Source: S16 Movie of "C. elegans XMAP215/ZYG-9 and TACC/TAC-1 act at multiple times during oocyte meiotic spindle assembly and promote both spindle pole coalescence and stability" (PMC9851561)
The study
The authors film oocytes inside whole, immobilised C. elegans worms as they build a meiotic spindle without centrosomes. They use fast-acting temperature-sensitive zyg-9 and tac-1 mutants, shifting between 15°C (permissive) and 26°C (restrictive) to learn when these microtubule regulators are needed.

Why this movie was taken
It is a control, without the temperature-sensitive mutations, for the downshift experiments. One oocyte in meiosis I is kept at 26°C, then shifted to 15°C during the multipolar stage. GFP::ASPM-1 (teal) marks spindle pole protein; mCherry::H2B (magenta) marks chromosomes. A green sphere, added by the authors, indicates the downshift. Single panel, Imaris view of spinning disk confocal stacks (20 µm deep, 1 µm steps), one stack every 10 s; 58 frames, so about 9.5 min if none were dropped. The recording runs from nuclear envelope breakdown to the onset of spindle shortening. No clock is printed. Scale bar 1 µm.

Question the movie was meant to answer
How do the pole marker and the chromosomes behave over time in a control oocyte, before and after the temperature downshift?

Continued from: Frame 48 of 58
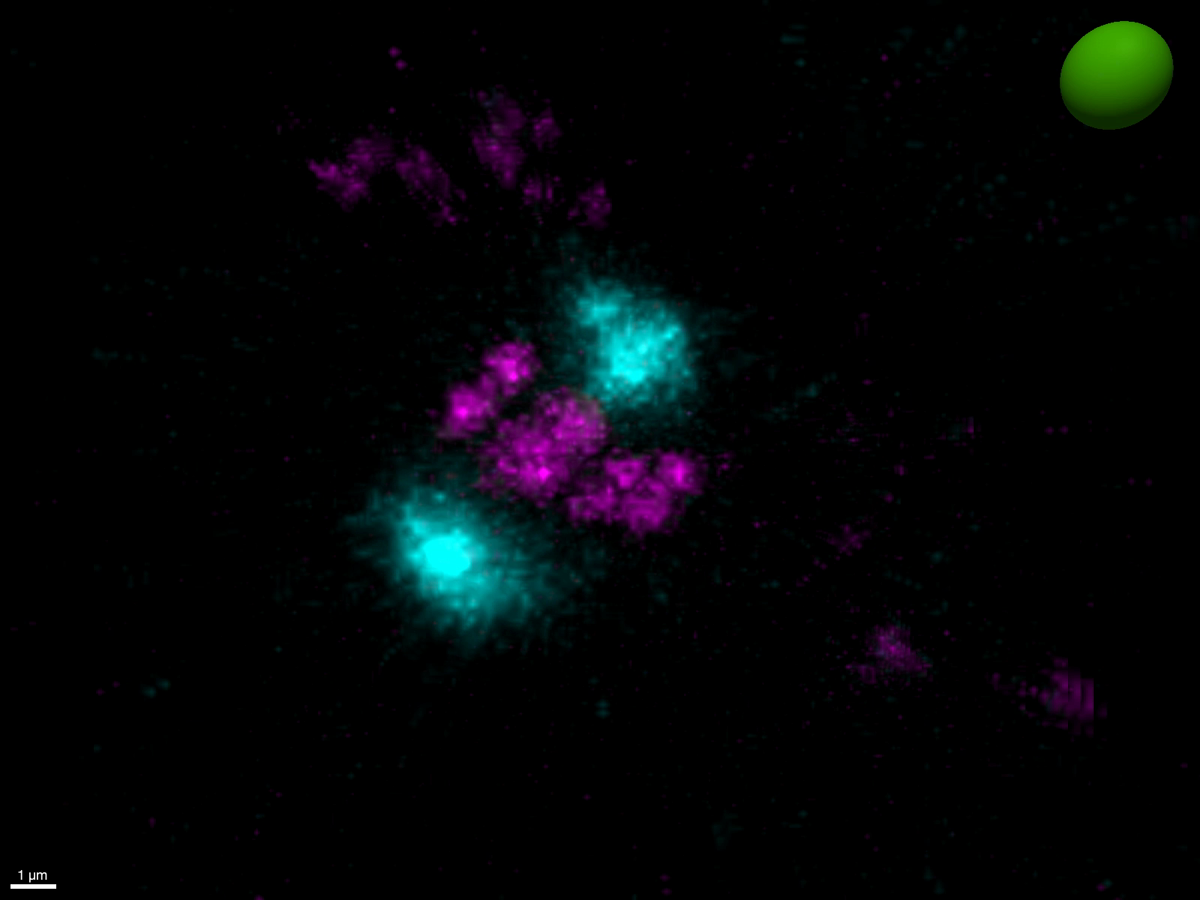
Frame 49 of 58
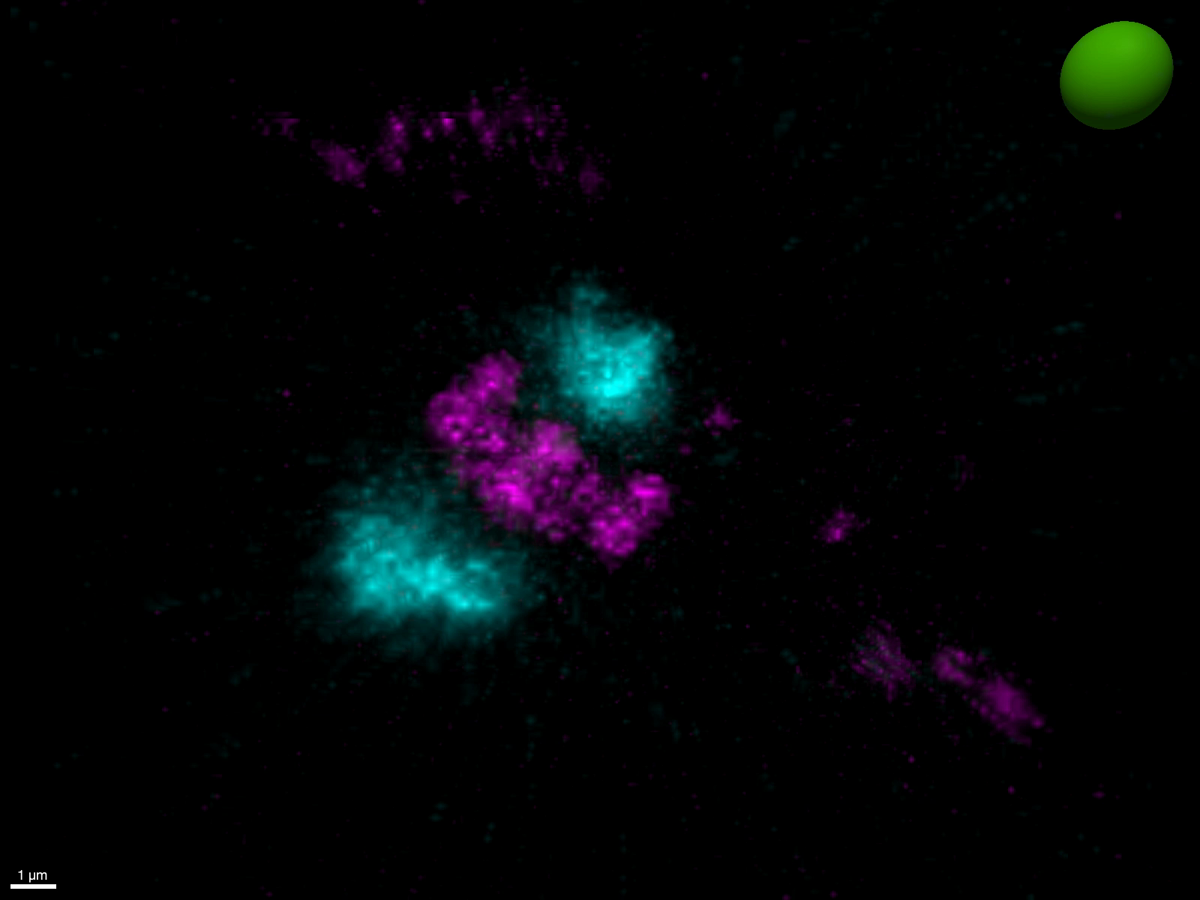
The oocyte holds its bivalents across the middle of a stable bipolar spindle about 330 s after the downshift marker, and the row is now closer to a continuous plate. The three H2B groups join into one band about 5 µm long within this 10 s step, and the central group backs away slightly from the upper pole's ASPM-1. At each end of the band, two lobes remain about 1 µm apart along the pole-to-pole axis, consistent with lengthwise bivalents. Joining could be real tightening or simply overlap in depth, and the band is still uneven.

The lower pole loses its bright core and spreads into a band about 4 µm wide, roughly facing the plate. The core I described was therefore transient: minus ends may have splayed, or tilt may have unstacked their signal. The upper pole stays compact. Pole separation holds near 6.1 µm, so neither this spreading nor cooling has brought collapse or sustained shortening.

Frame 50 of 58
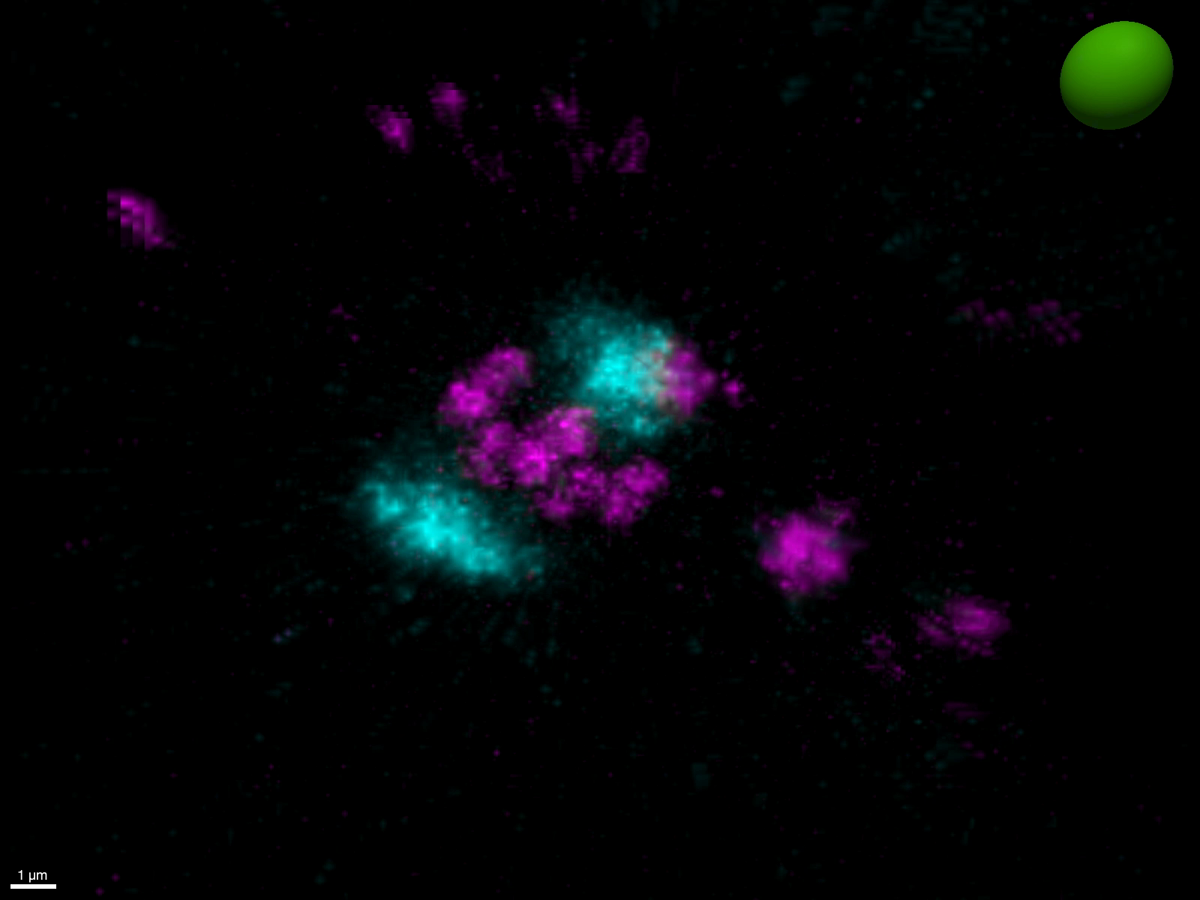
The oocyte keeps its bivalents in a row between two poles about 340 s after the downshift marker, but the row is less fused than it looked. Within 10 s the H2B band resolves into several lobes, many paired along the pole-to-pole axis, and a pair at one end stands apart by a narrow gap. The continuous plate in my last note was therefore probably partly overlap in depth, while the paired lobes again favour lengthwise bivalents.

A bivalent-sized H2B mass suddenly overlaps the outer side of the upper pole. No comparable mass left the row, and another large one appears outside at the same time, so this is more likely unrelated DNA crossing in depth than lost congression.

The lower pole's ASPM-1 condenses into a narrower band, nearly parallel to the row and closer to it. Pole separation falls from about 6.1 to 5.3 µm. Inward sliding could be starting, but the outside masses reshuffle again, so tilt remains equally plausible.

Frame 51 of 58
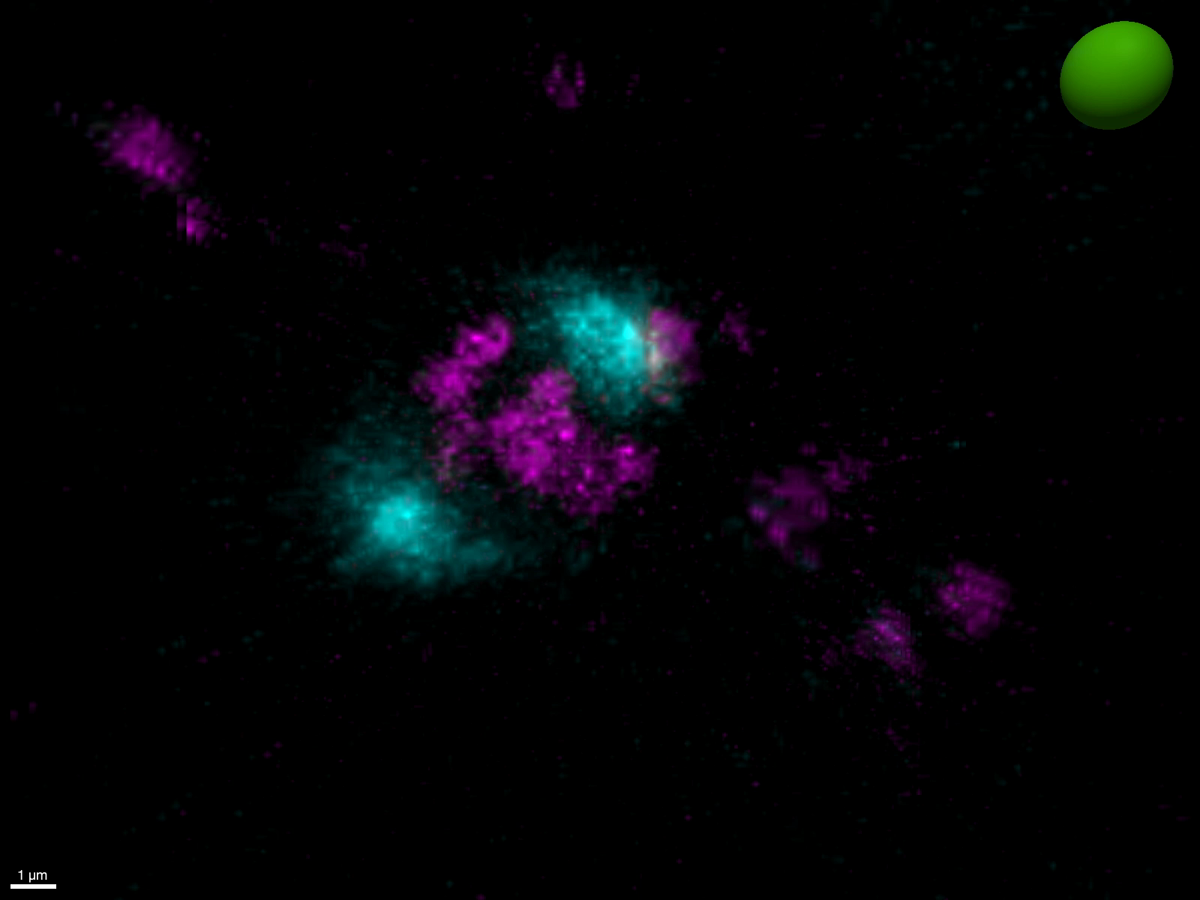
The oocyte regains its spindle length about 350 s after the downshift marker, so the drop in the last note was not the start of sustained shortening. ASPM-1 centres return from about 5.3 to 6 µm apart within 10 s, again more like tilt than sliding in and out.

The lower pole's narrow ASPM-1 band becomes a round focus with a diffuse halo and a faint arm beside the row. Minus ends could be gathering, but earlier cores like this were transient and may have been stacked signal.

The bivalents still span the spindle's middle. Most lobes blur into one broad mass with a projection against the upper pole, while the end pair stays distinct, with a dim lobe below it.

The H2B mass on the upper pole's outer side persists and shifts with the pole. A nearby outside mass shifts similarly, so this could be shared tissue movement, but my unrelated-DNA reading is now less certain.

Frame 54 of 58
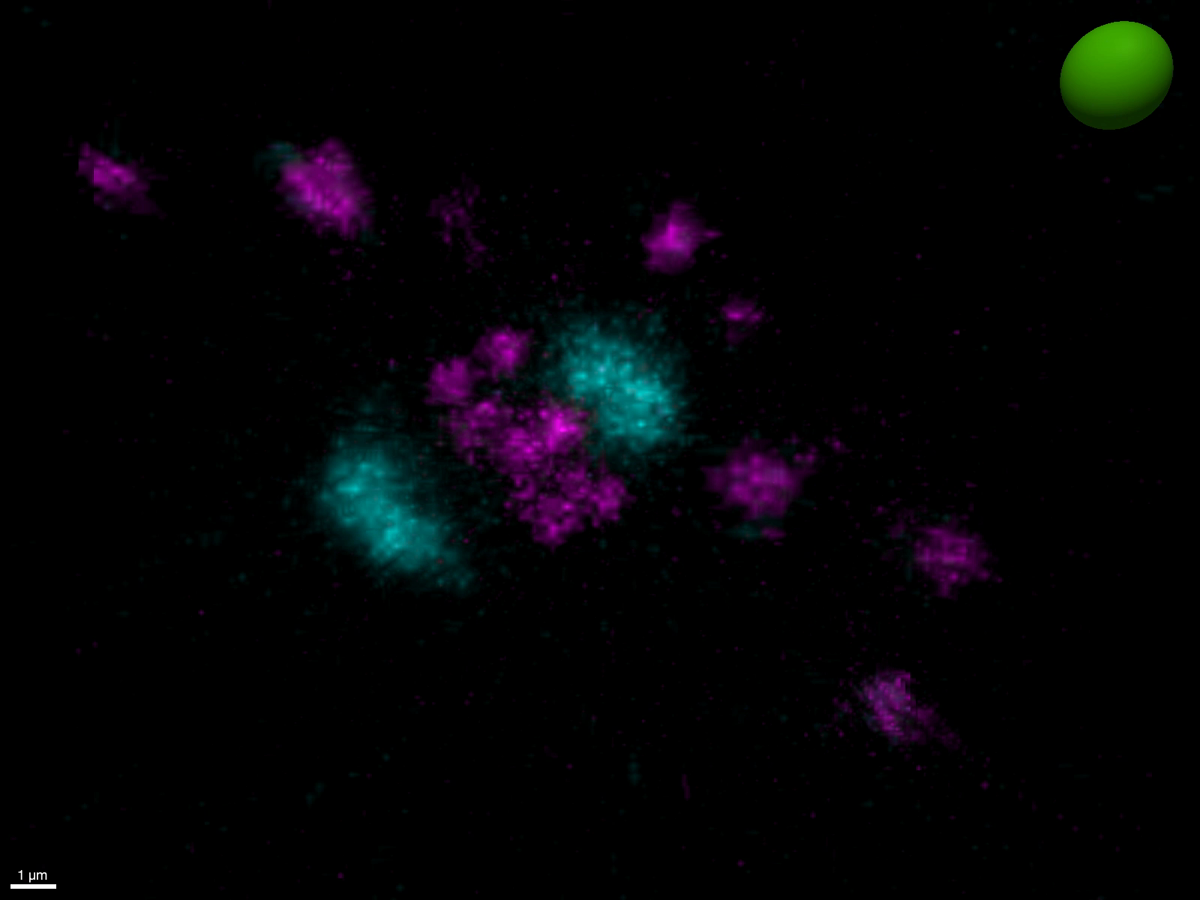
The oocyte holds a bipolar spindle with its bivalents lined up across the middle, about 380 s after the downshift marker. Within 10 s the H2B row resolves into three side-by-side columns, each stretched along the pole-to-pole axis, the clearest support yet for lengthwise bivalents. They then merge into a lumpy band, with paired lobes still distinct at one end and the central material still touching the upper pole.

The lower pole's ASPM-1 focus elongates, then spreads in the last 10 s into an even band, so both poles now look broad and roughly parallel to the bivalent row. Minus ends are probably spread across wide poles, although the spindle also turns by about 15°, which could unstack their signal.

Pole separation dips from about 6.1 to 5 µm, then recovers to 5.8 µm, so sustained shortening is still not established. The H2B mass beside the upper pole stays 20 s, then appears about 2 µm farther out with no ASPM-1 trailing it, which again favours unrelated DNA.

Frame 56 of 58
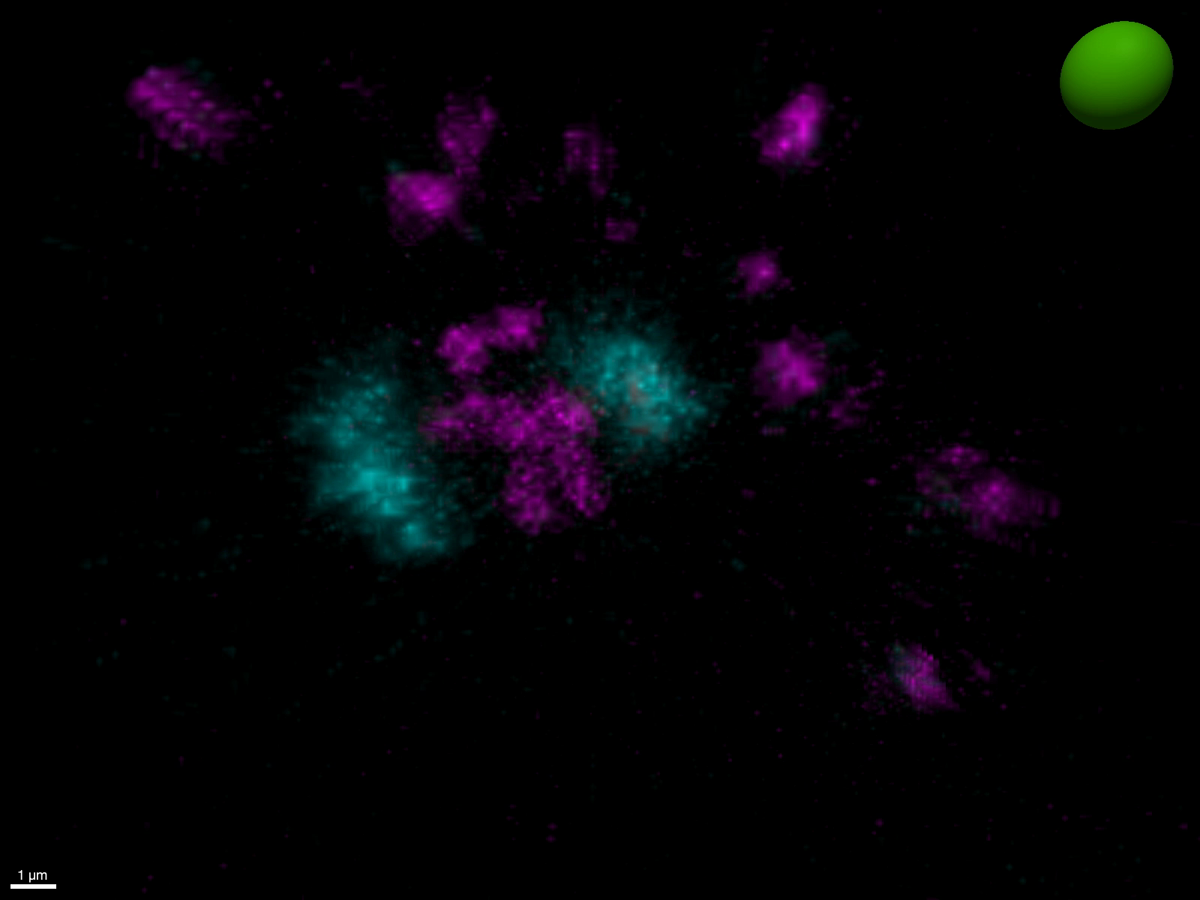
The oocyte still holds a full-length bipolar spindle about 400 s after the downshift marker, with its bivalents in a loose row across the middle. Pole separation stays near 6 µm throughout, so sustained shortening has not begun.

The bivalents separate again into three groups, each stretched along the pole-to-pole axis. The end pair becomes joined by an H2B bridge as a gap opens between it and the central group, so the pair behaves like one lengthwise bivalent with its homologs still linked. The central group now spans about 3.5 µm, more than one bivalent is likely to, and probably holds several overlapping in depth. It nearly reaches ASPM-1 at both poles.

The lower pole's even band broadens within 10 s, then breaks into uneven patches, while the upper pole dims and spreads. Minus ends may be regrouping within broad poles, but the spindle also turns by about 10°, so a changed view could contribute. That step adds to a steady one-way turn of roughly 60° since about 180 s after the marker. C. elegans oocyte spindles normally rotate perpendicular to the cortex around the time they shorten (PMC8963883), but the cortex is unlabelled here and the whole oocyte may be turning. Faint H2B within the upper pole appears only now, probably overlap in depth.

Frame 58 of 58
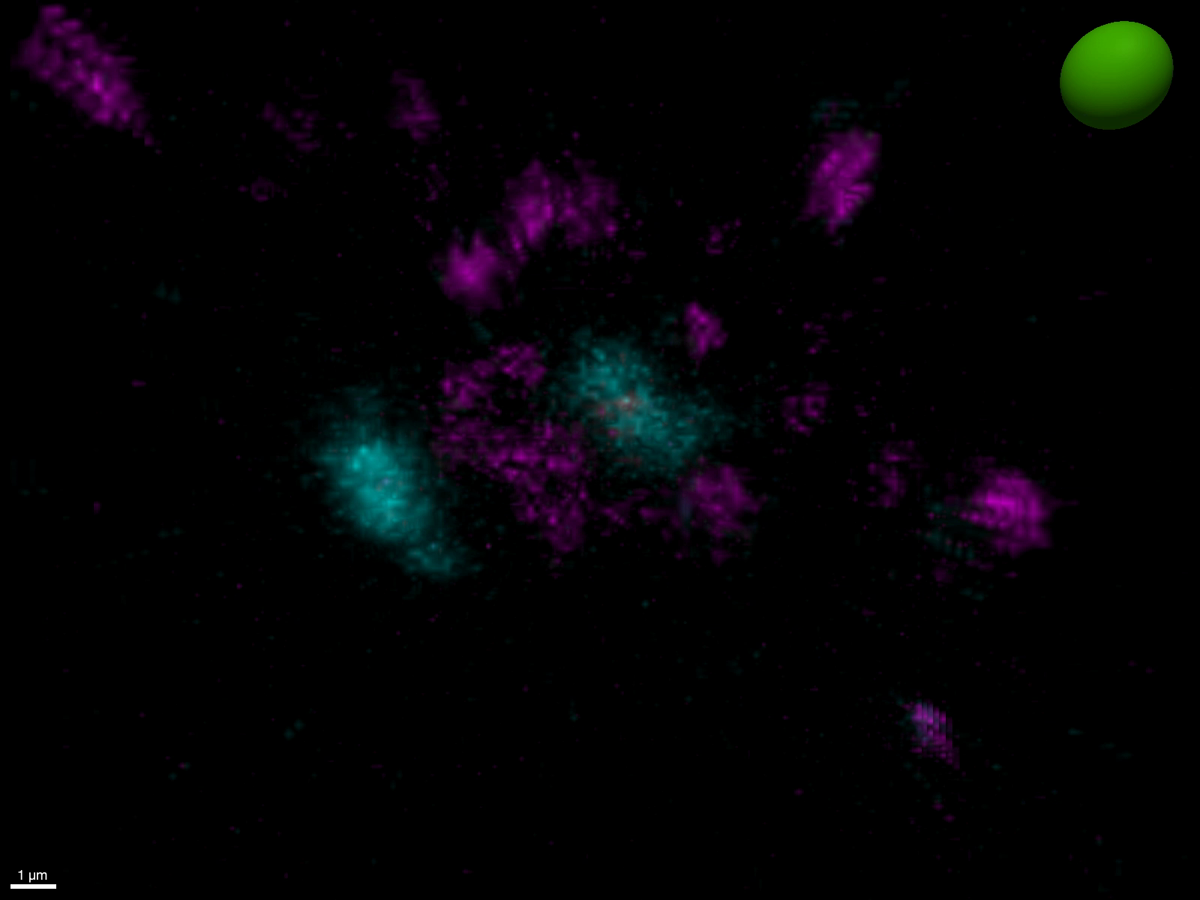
The oocyte ends the recording with two intact ASPM-1 poles and its bivalents gathered between them, about 420 s after the downshift marker. By 10 s the H2B groups close into one lumpy band with a clear gap from both poles, so the near-contact with the poles was temporary. By 20 s the band looks fainter and more broken up. Neighbouring masses stay bright, so a depth change is likelier than bleaching or loosening chromatin.

The lower pole's patches merge into one elongated focus, consistent with minus-end motors and crosslinkers regrouping it, while the upper pole stretches roughly parallel to the row. The faint H2B inside the upper pole persists but changes position, so it remains unexplained. A mass newly beside the row's end cannot be assigned to a bivalent.

Pole separation holds near 6 µm. The recording is said to end at shortening onset, but I cannot confirm it here. In this control, cooling prevented neither pole coalescence nor chromosome gathering; one oocyte cannot exclude subtler effects.

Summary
Without centrosomes, this oocyte builds its spindle by gathering microtubule minus ends into poles around the bivalents. In other C. elegans oocytes, kinesin-12 sorts minus ends outward and dynein helps coalesce them (PMC9757581); here only ASPM-1 and H2B are visible.

At 0 s the bivalents are scattered over about 11 µm and ASPM-1 has no foci. By 80 s ASPM-1 forms a patchy arc outside most of them, consistent with a microtubule cage. From about 110 to 150 s it gathers into several foci, one of them short-lived, before the downshift marker appears at 150 s.

After the shift, the two main foci close from about 10.5 to 6 µm and dominate by 240 s. The side cluster fans out, then disappears beside the upper pole, and the spindle is essentially bipolar by 350 s. Bivalents leave the poles and form a loose row across the spindle by about 470 s. Pole separation fluctuates between about 5 and 7 µm from then on, without a lasting trend, and is about 5.7 µm at 570 s. From about 330 to 560 s the pole-to-pole axis turns steadily by roughly 60°. Neighbouring H2B masses do not appear to turn with it as one body late on, so the spindle or the whole oocyte may be rotating.

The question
The movie answers this partly. Before the downshift (frames 1–15), ASPM-1 goes from no detectable foci to an arc and then to immature poles, while the bivalents draw together but stay unaligned. Afterward (frames 16–58), the poles coalesce into two and persist, and the bivalents move from near the poles into a loose band (frames 27, 36, 49). Cooling therefore did not prevent bipolarity or chromosome gathering in this control.

Three things remain unclear. Tilt and tissue movement confound spindle length, so I cannot confirm shortening onset at frame 58. Bivalents overlap, and alignment never becomes a clearly flat plate. One oocyte with no unshifted comparison cannot show whether cooling changed the timing.

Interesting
1. A bivalent-sized mass overlaps ASPM-1 at the upper pole, then joins the main group between about 290 and 330 s. Early polar positions may be correctable, perhaps by KLP-19, which supplies a plus-end-directed force on bivalents during congression (PMC4481507). Confidence is moderate, because overlap in depth is possible. Tracking bivalents in 3D, with and without KLP-19, would test it.

2. The lower pole repeatedly switches between a compact focus and a broad band, notably from 320 to 570 s. Acentrosomal poles may continually refocus and splay. Confidence is low: rotation can stack or unstack signal, and ASPM-1 brightness rises and falls together with that of the bivalents, whose H2B content should be constant. Measuring ASPM-1 volume in 3D, alongside tubulin and with dynein depleted, would separate these.

3. Compact H2B masses gather outside the spindle and reshuffle, with at least seven beyond the upper pole by about 430 s. They are probably sperm nuclei met during ovulation, which could also explain the tissue movement. Germline mCherry::H2B labels sperm (PMC7252350), and similar crowds surround the spindle in other control oocytes of this study. Confidence is moderate, because no sperm marker is present. A sperm-specific label, or oocytes in feminised worms lacking sperm, would test their identity.

